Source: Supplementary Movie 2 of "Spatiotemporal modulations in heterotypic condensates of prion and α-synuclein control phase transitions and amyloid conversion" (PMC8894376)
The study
The authors mix two purified recombinant human proteins, prion protein (PrP) and α-synuclein (α-Syn), in a test tube and study their phase separation into condensates, what RNA does to these condensates, and how they age. There are no cells.

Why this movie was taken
It belongs to the experiments in which RNA (single-stranded polyU) is added to PrP–α-Syn condensates. The mixture is PrP (60 µM), α-Syn (90 µM) and RNA (150 ng/µL), in a chambered coverglass at room temperature, on a confocal microscope with a 63× oil objective. One channel is shown, in green: probably Alexa-488-labelled protein, doped at about 1% into unlabelled protein. The file does not say whether PrP or α-Syn carries the label. RNA is not stated to be labelled. Single panel, 20 frames; the printed clock runs from 00:00 to 00:19 (units not given, probably minutes:seconds). Scale bar 10 µm.

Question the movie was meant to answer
What do the condensates look like at this RNA concentration, how is the labelled protein distributed in them, and how do they behave over time?

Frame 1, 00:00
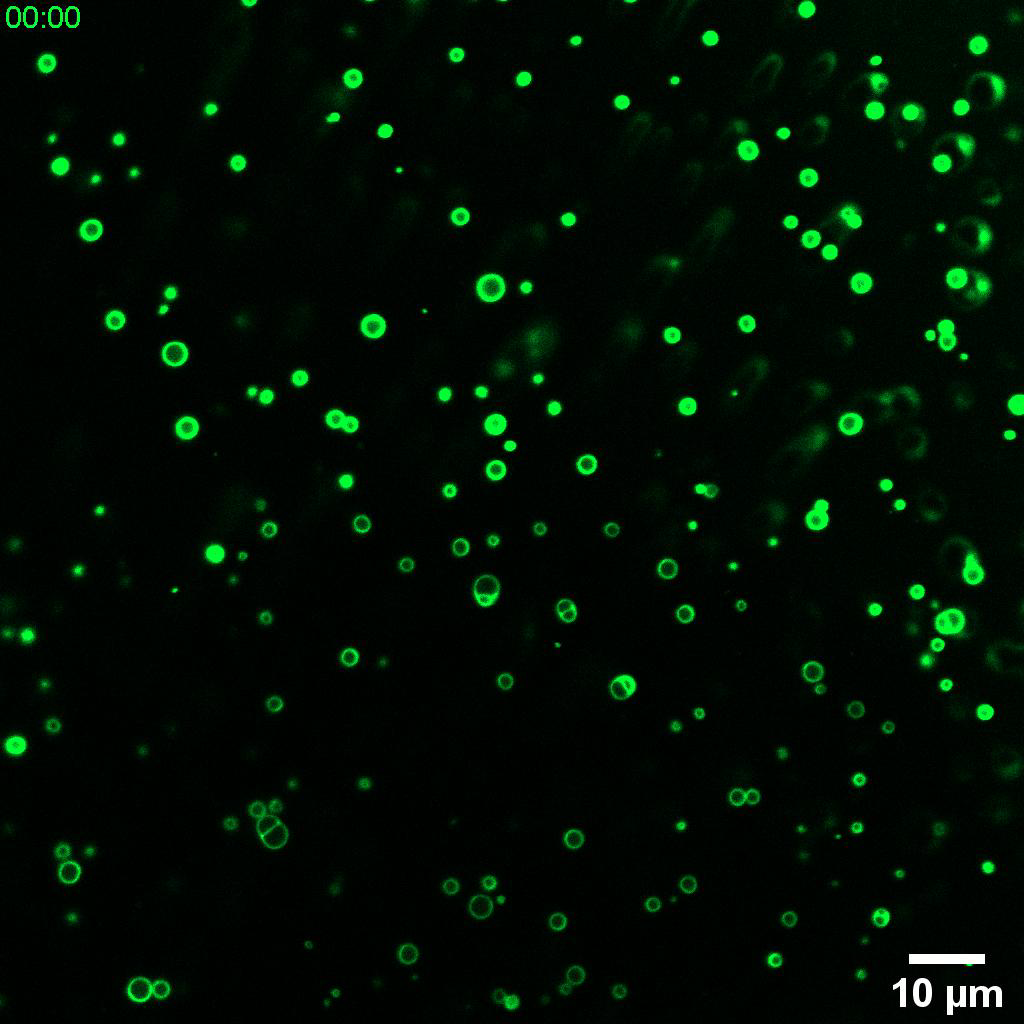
PrP and α-Syn form heterotypic condensates here, probably held together largely by attraction between PrP's positively charged, disordered N-terminal region, which is needed to cluster α-Syn oligomers (PMC7347944), and α-Syn's acidic C-terminal tail, which lets α-Syn coacervate with polycations (PMC9357037). PolyU is a polyanion that can compete with α-Syn for PrP. In other protein–RNA mixtures, a little RNA stabilises condensates and more destabilises them (PMC10398262). Charge imbalance is one proposed route to hollow, vesicle-like condensates, though in simulations they also form without it (PMC13001306). The movie asks which architecture this RNA dose gives, and whether it lasts.

The mixture is already phase-separated, with labelled protein concentrated in round bodies up to about 4 µm across and little in the surrounding solution. Many are hollow: protein forms a rim around a depleted lumen. Rims are thick and bright around dim cores in one part of the field and thin around nearly dark lumens in another, so the population may be at different stages, perhaps through uneven RNA mixing. Focal height could contribute, and the brightest rims sit at the display ceiling, which makes them look thicker. Small, evenly filled bodies may be true droplets or shells too small to resolve. Some paired compartments share a protein wall, suggesting contact or incomplete fusion, or lumens forming within one condensate. What fills the lumens, possibly RNA or dilute buffer, cannot be seen. Smeared, blurred bodies near one side, several of them hollow, probably lie out of focus, perhaps on the glass.

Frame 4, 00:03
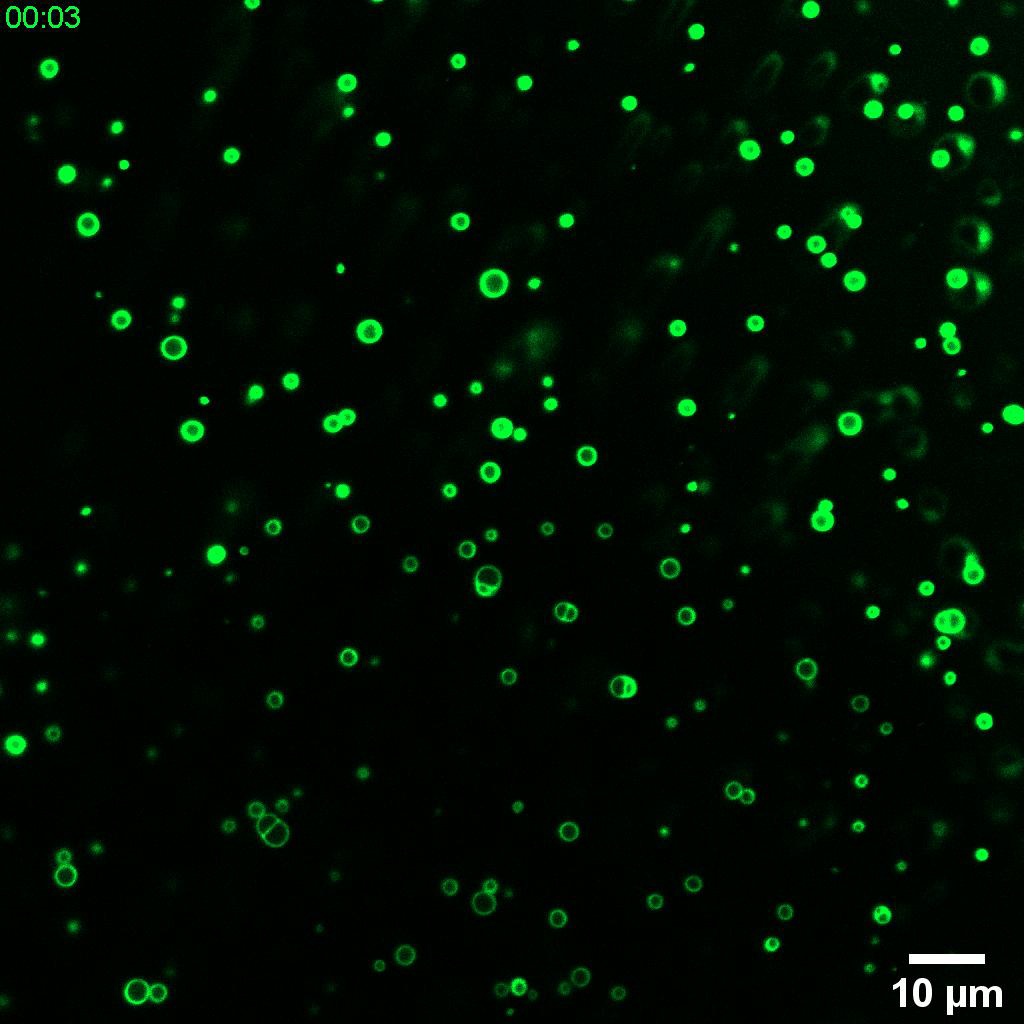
The hollow condensates persist as mostly suspended, thermally jostled bodies, with no clear fusion, bursting or filling of a lumen over this interval. Neighbours shift typically by about a micrometre in unrelated directions, as expected for Brownian motion of micrometre-sized particles over seconds, which supports reading the clock as seconds. Small bodies brighten or fade as they cross the focal plane, so their coming and going need not mean assembly or dissolution.

Some shells meet in these first seconds. In the lower field a small thin-walled shell closes on a larger one, their centres drawing in from about 3.3 to 2.2 µm until the rims abut. A similar pair near the lower left comes together too, each partner keeping its own lumen. Joined compartments move as units: a two-lumen condensate near the centre turns by almost 50°, swinging its dividing wall with it. That wall is therefore a real septum, not chance overlap. A liquid shell could still persist if fusion is slow or surface charge resists merging, so this does not show that the protein has gelled.

The smeared bodies stay fixed while their neighbours jiggle, and a few sharp condensates near them hardly move either. These are probably stuck to, or spread on, the glass.

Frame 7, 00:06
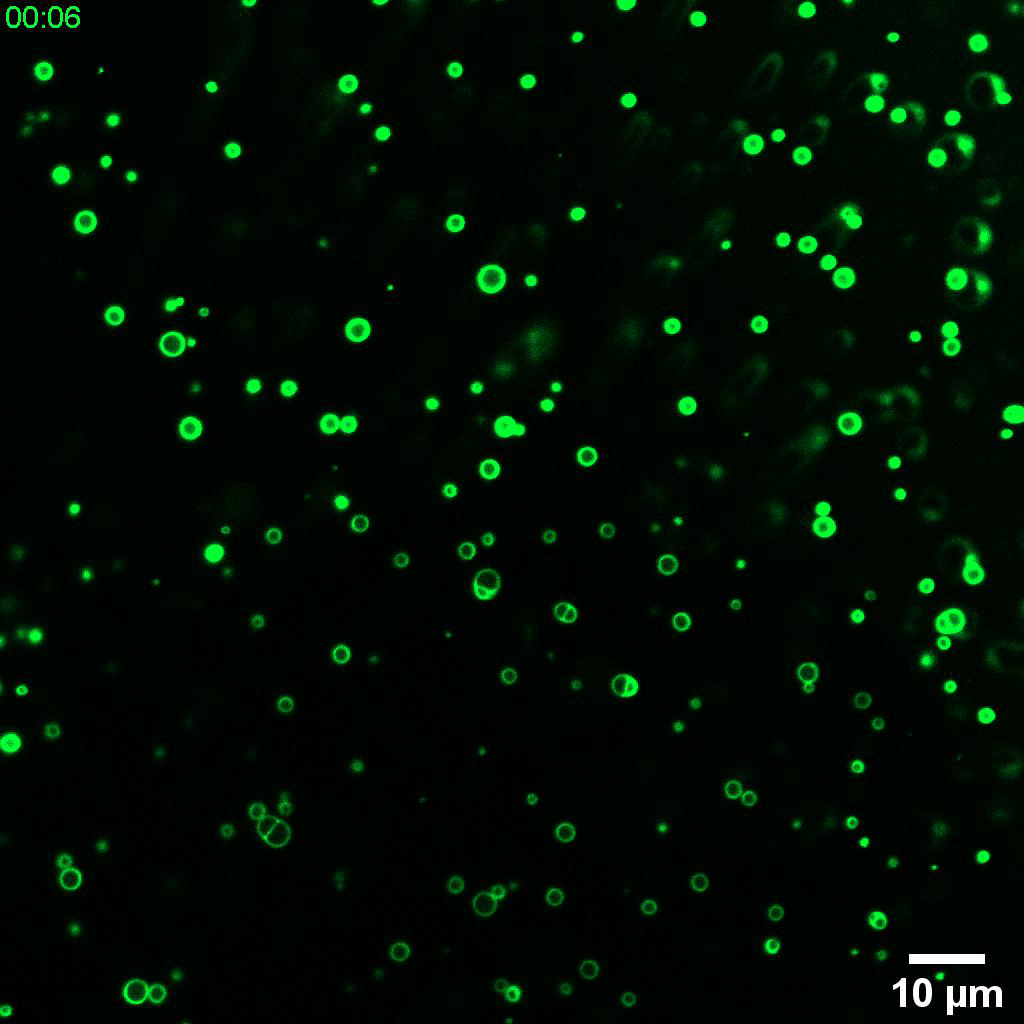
The shells keep diffusing and touching, but contact still does not lead quickly to fusion. In the upper half of the field, two thick-walled condensates that overlapped now sit side by side, each with its own lumen. They have probably pivoted into the same plane, so part of their earlier overlap was projection rather than merging. About 20 µm away, nearer the middle of the field, a large–small pair has drawn closer and now shares a continuous outline. This could be the start of coalescence or the small one slipping partly above its partner; later frames should tell. Small bodies also come into focus against two larger shells, though sticking is not yet shown. The two thin-walled pairs that met in the lower field remain together.

Condensates about 3 µm wide move by roughly 1 µm (root mean square) in these three clock units, and one moves 1.5 µm. Free spheres of that size in water would cover about 1.4 µm in three seconds. The motion therefore fits seconds with extra drag, perhaps from nearby glass or a more viscous solution. Thin- and thick-walled shells keep their regional separation, so neither form visibly converts on this timescale.

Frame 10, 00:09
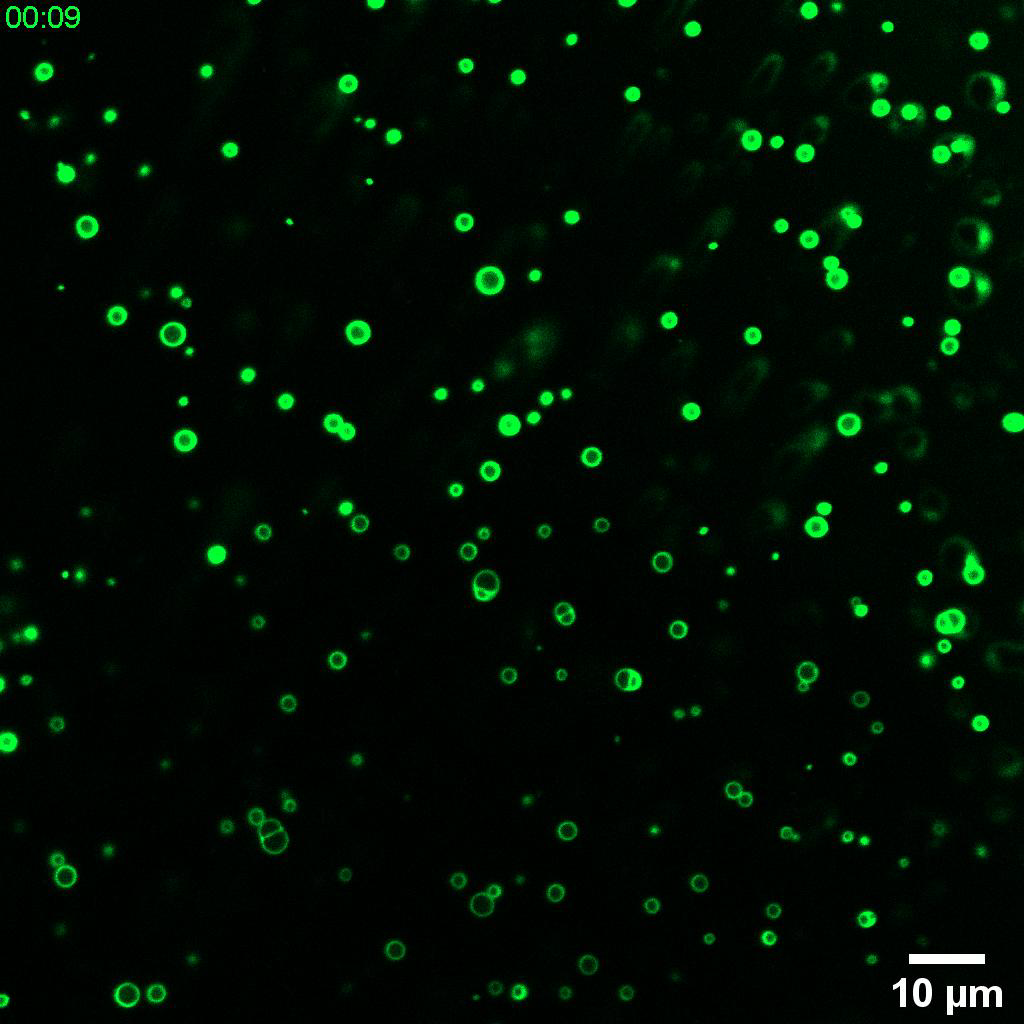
Contact between these condensates is at least sometimes reversible. The large–small pair near the middle of the field, which had shared one outline, has separated, with about 1 µm of dark solution now between the partners. That outline was therefore a brief touch or an overlap in depth, which rules out the coalescence I suggested earlier. Near the bottom edge, two thin-walled shells that sat edge to edge have also moved apart, each still round with its lumen intact. In the right half of the field, a small filled body that had sat on a thick-walled condensate's rim also comes off it, leaving a dark gap of up to 0.8 µm at 00:08.

Other partners hold together. The thick-walled pair left of centre overlaps again and pivots without parting, the thin-walled pairs that met early in the lower field stay rim to rim, and the two-lumen condensates turn with their dividing walls intact. The population thus seems to contain both passing encounters and durable joins. Probably, excess charge at the shell surface, perhaps from polyU, resists intimate contact, while joins last once protein surfaces connect or when lumens form within one condensate. This could slow coarsening, but surface charge is not measured here.

No lumen visibly fills or bursts.

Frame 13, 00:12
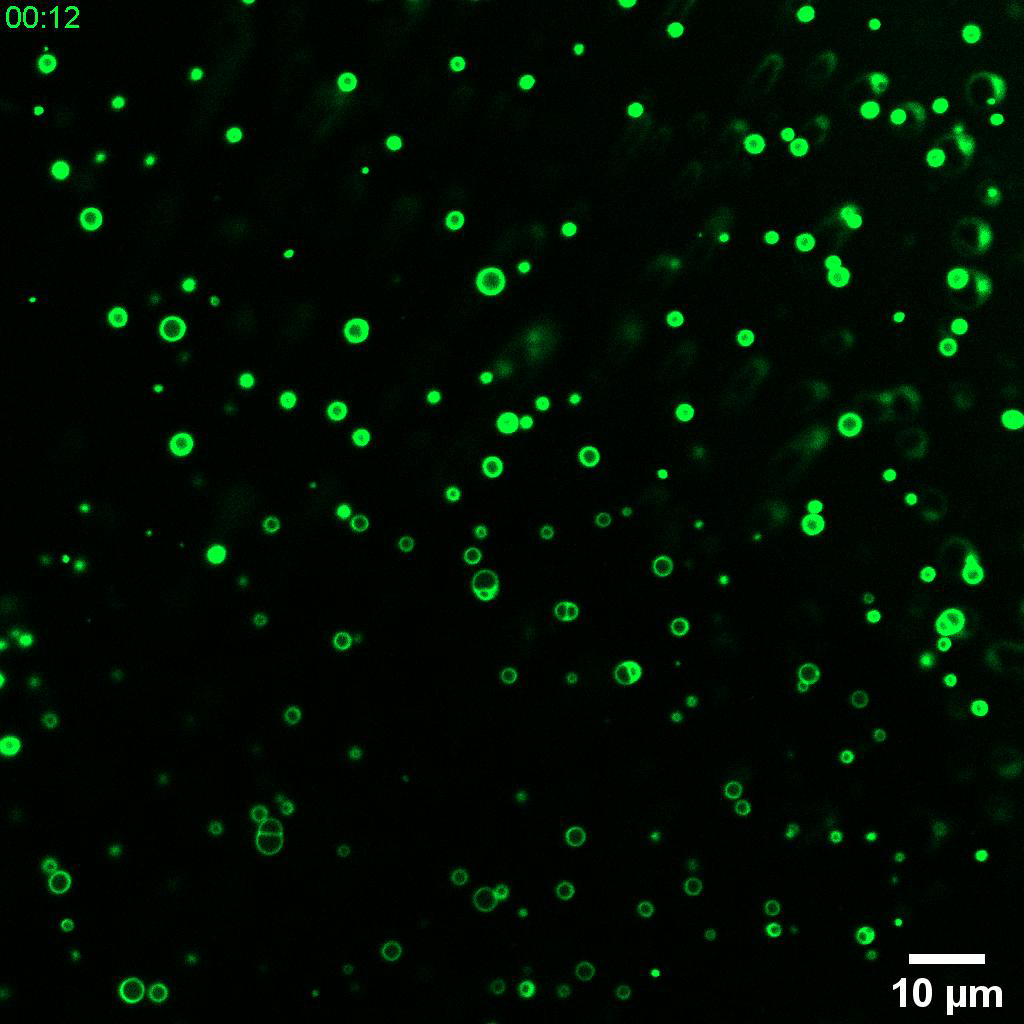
Condensates that merely touch continue to come apart, and some meet again. The overlapping thick-walled pair left of centre in the upper field, each about 2.5 µm wide, first slides to edge contact, then opens a gap of about 2 µm within two clock units. Both partners keep their round shape and their lumen, so their contact was at most weak or partly overlap in depth. A thin-walled doublet in the lower field, touching since the start, also opens a gap of about 0.7 µm at 00:11. The small filled body that had left its thick-walled partner's rim touches it, parts narrowly at 00:11 and touches it again. The large and small bodies near the middle of the field that had separated are also back in contact. They still measure about 2.8 and 1.7 µm, so neither has visibly grown at the other's expense.

Other joins hold. The small thin-walled shell that settled against a larger one in the first seconds stays about 2.2 µm from its centre, so a shared wall inside one body is not the only lasting association. Two-lumen condensates turn as units, their dividing walls whole. In the lower field, one wall is nearly straight between similar-sized lumens, much like the film between two joined soap bubbles. That would fit a liquid-like shell balancing interfacial tension, though a set gel could keep the same shape.

No fusion, collapse or filling of lumens is seen.

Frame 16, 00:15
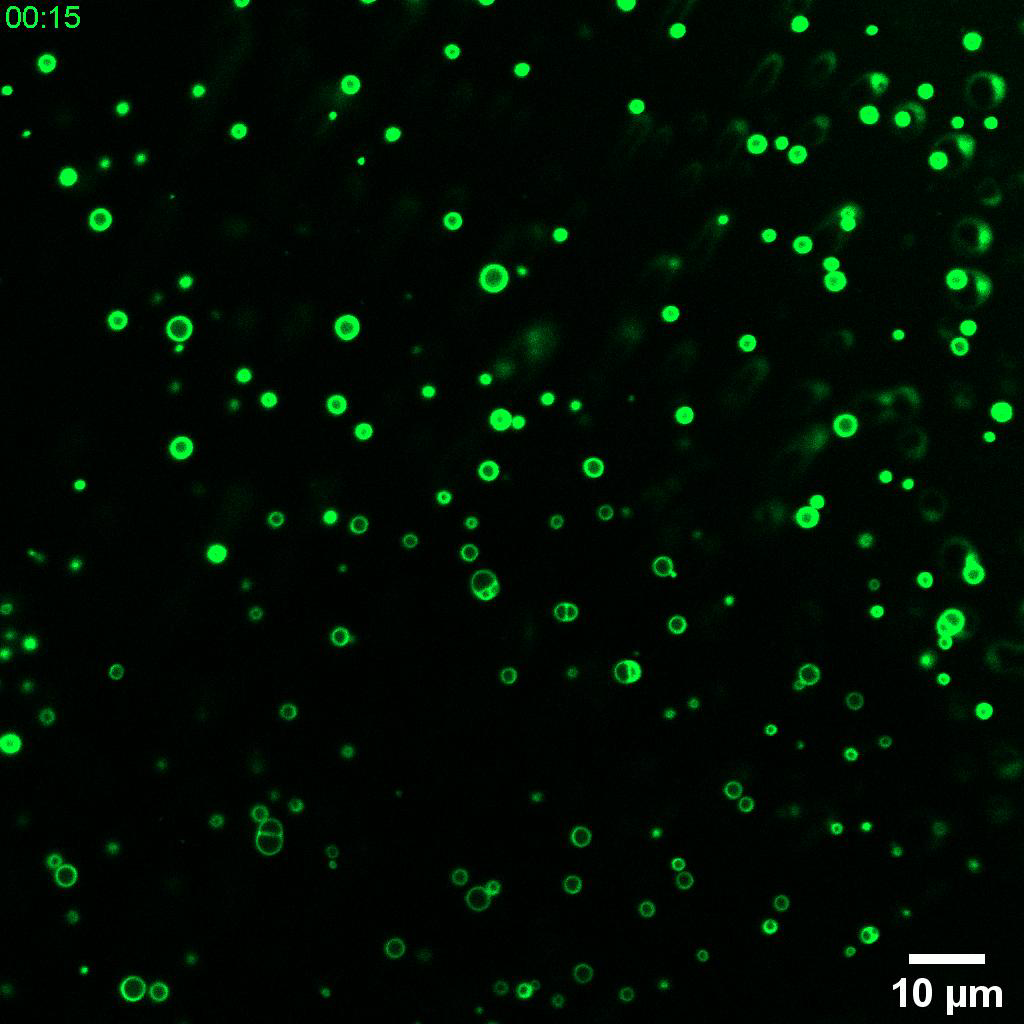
Some touching condensates stay together for several clock units without merging. The large thick-walled body and its small neighbour near the middle of the field remain in contact or slightly overlapping throughout, shifting together by about 1 µm. Among the thick-walled population, a small filled body swings around its larger partner's rim by tens of degrees while both keep their outlines. Its distance from the partner's centre varies, and the two had briefly parted just before this interval, so it is at most loosely held. The thin-walled shells that settled against larger ones early in the movie keep steadier distances and are the better candidates for weak adhesion. Shells may resist merging because of surface charge or slow internal flow; this movie cannot separate these causes.

Other neighbours part: a small filled body close beside a thin-walled shell drifts away, with no visible exchange of form. The large multi-lumen condensate near the centre turns, carrying its small compartments around with it, walls intact. Lumens and regional wall differences persist, so hollow architecture is stable over these 15 clock units, though slower ageing remains untested.

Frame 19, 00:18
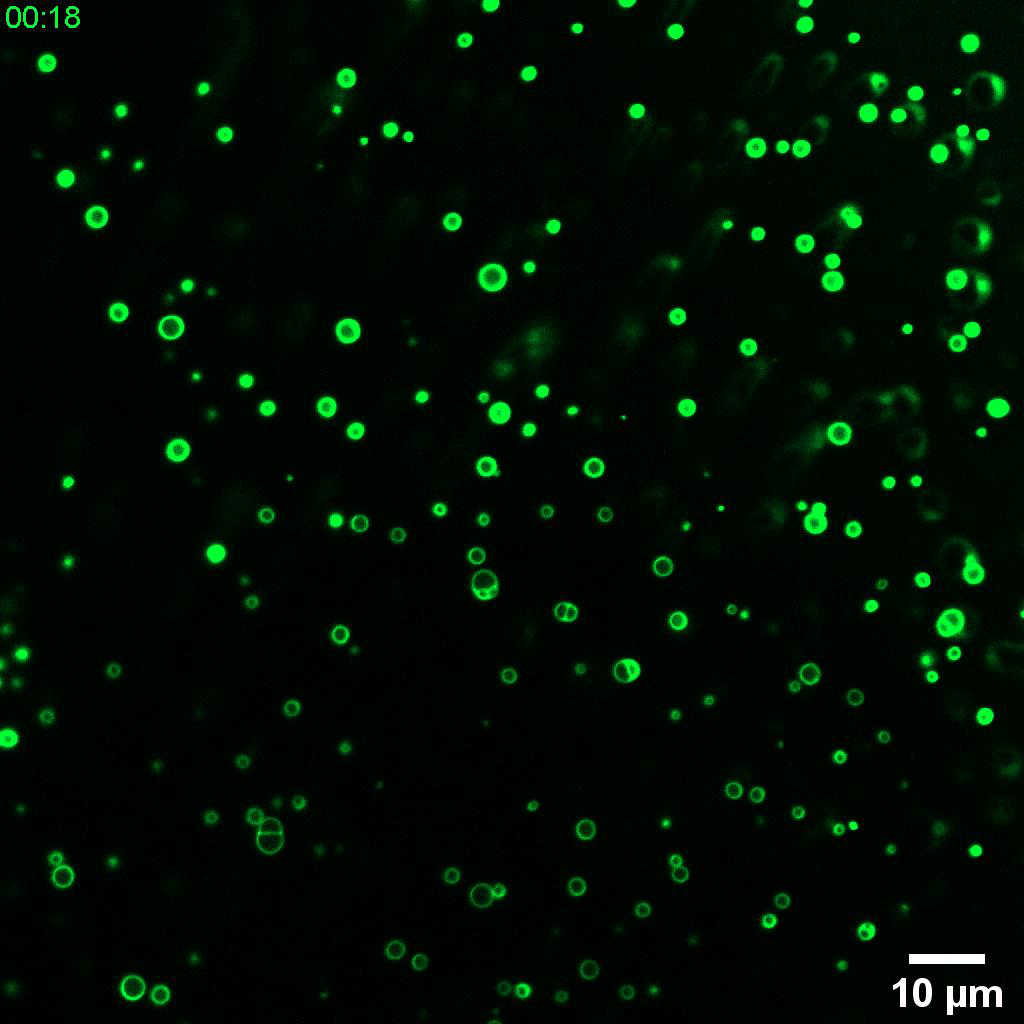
Apparent contacts between separate PrP–α-Syn condensates continue to break, while compartments divided by protein walls stay joined. The large thick-walled body and small neighbour near the middle of the field begin to part within one clock unit and end about 2 µm apart. Both keep their outlines and widths, so that contact was weak at most, or merely an encounter lasting a few seconds. A small hollow body also leaves the rim of a multi-lumen condensate toward the right edge, ending about 1.6 µm away. The multi-lumen body itself hardly moves, so it is probably stuck to the glass.

The small filled body on the rim of a thick-walled partner remains with it, now overlapping more deeply in the image. Their centres lie closer than the two radii allow for bodies touching in one plane, so this is partly projection rather than merging. Two thin-walled pairs in the lower field, rim to rim since the first seconds, still hold. Two-lumen condensates pivot with walls intact, and the nearly straight septum in the lower field persists.

No lumen fills or bursts. At this RNA dose, the hollow architecture therefore outlasts many collisions, but whether the shells are liquid or gelled, and what their lumens hold, stays unresolved.

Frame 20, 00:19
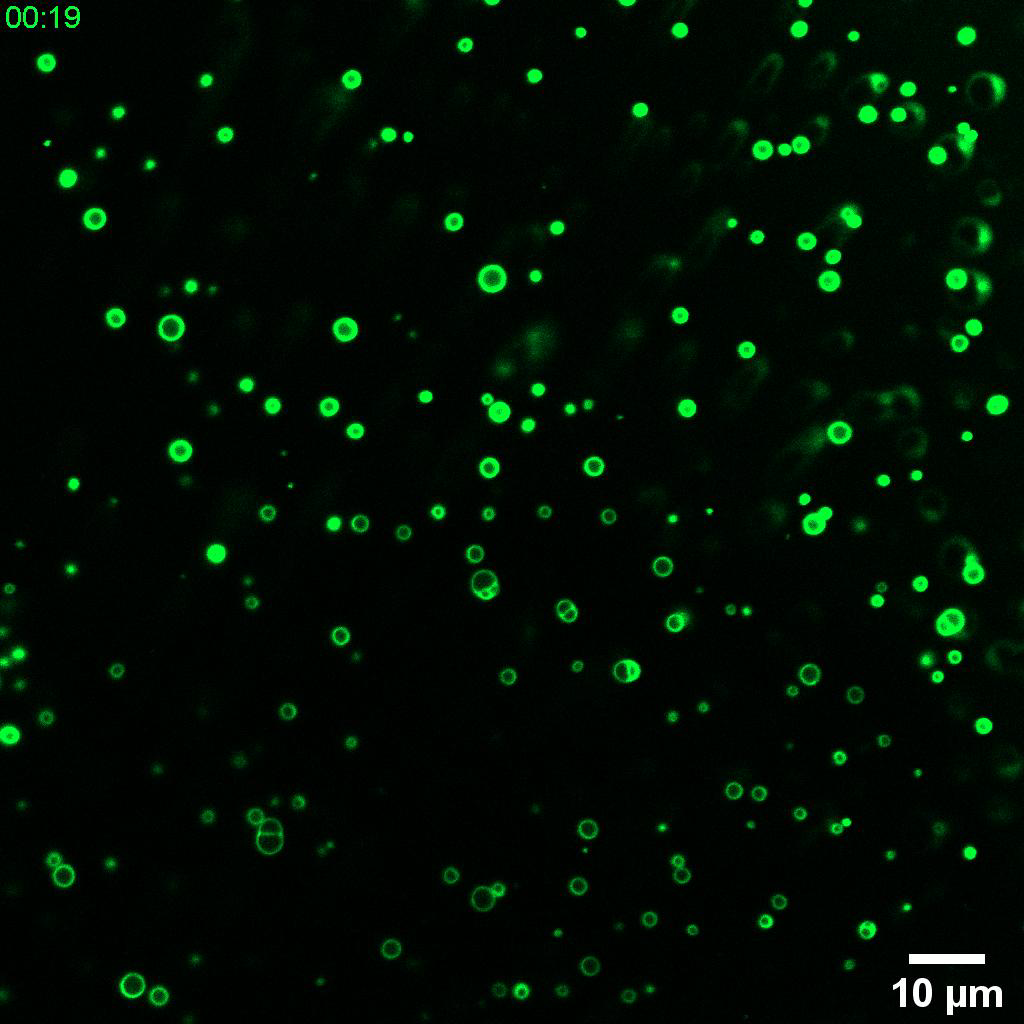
The hollow PrP–α-Syn condensates end the movie with their architecture intact, still turning and jostling without visible fusion. A two-lumen condensate just below the centre rotates by roughly 40° in this one clock unit and carries its dividing wall with it. That is plausible rotational Brownian motion for a body about 3 µm long in watery solution over a second. Its neighbour with unequal compartments also turns, by about 15°, wall unbroken, and the straight septum in the lower field persists.

Among the thick-walled population, the small filled body swings about 35° further around its larger partner, its outline distinct. Having left this rim and returned earlier, it may be only a repeated neighbour rather than firmly stuck. Farther up the field, a large and a small thick-walled body that had touched for about ten clock units part, their gap widening from about 0.3 to 0.9 µm. In the lower field, by contrast, the thin-walled shells that joined larger neighbours in the first seconds are still in place.

Protein-rich shells at this RNA dose thus persist over 19 clock units, probably seconds. Tests of internal mobility, such as photobleaching recovery, and longer observation would be needed to judge fluidity and ageing.

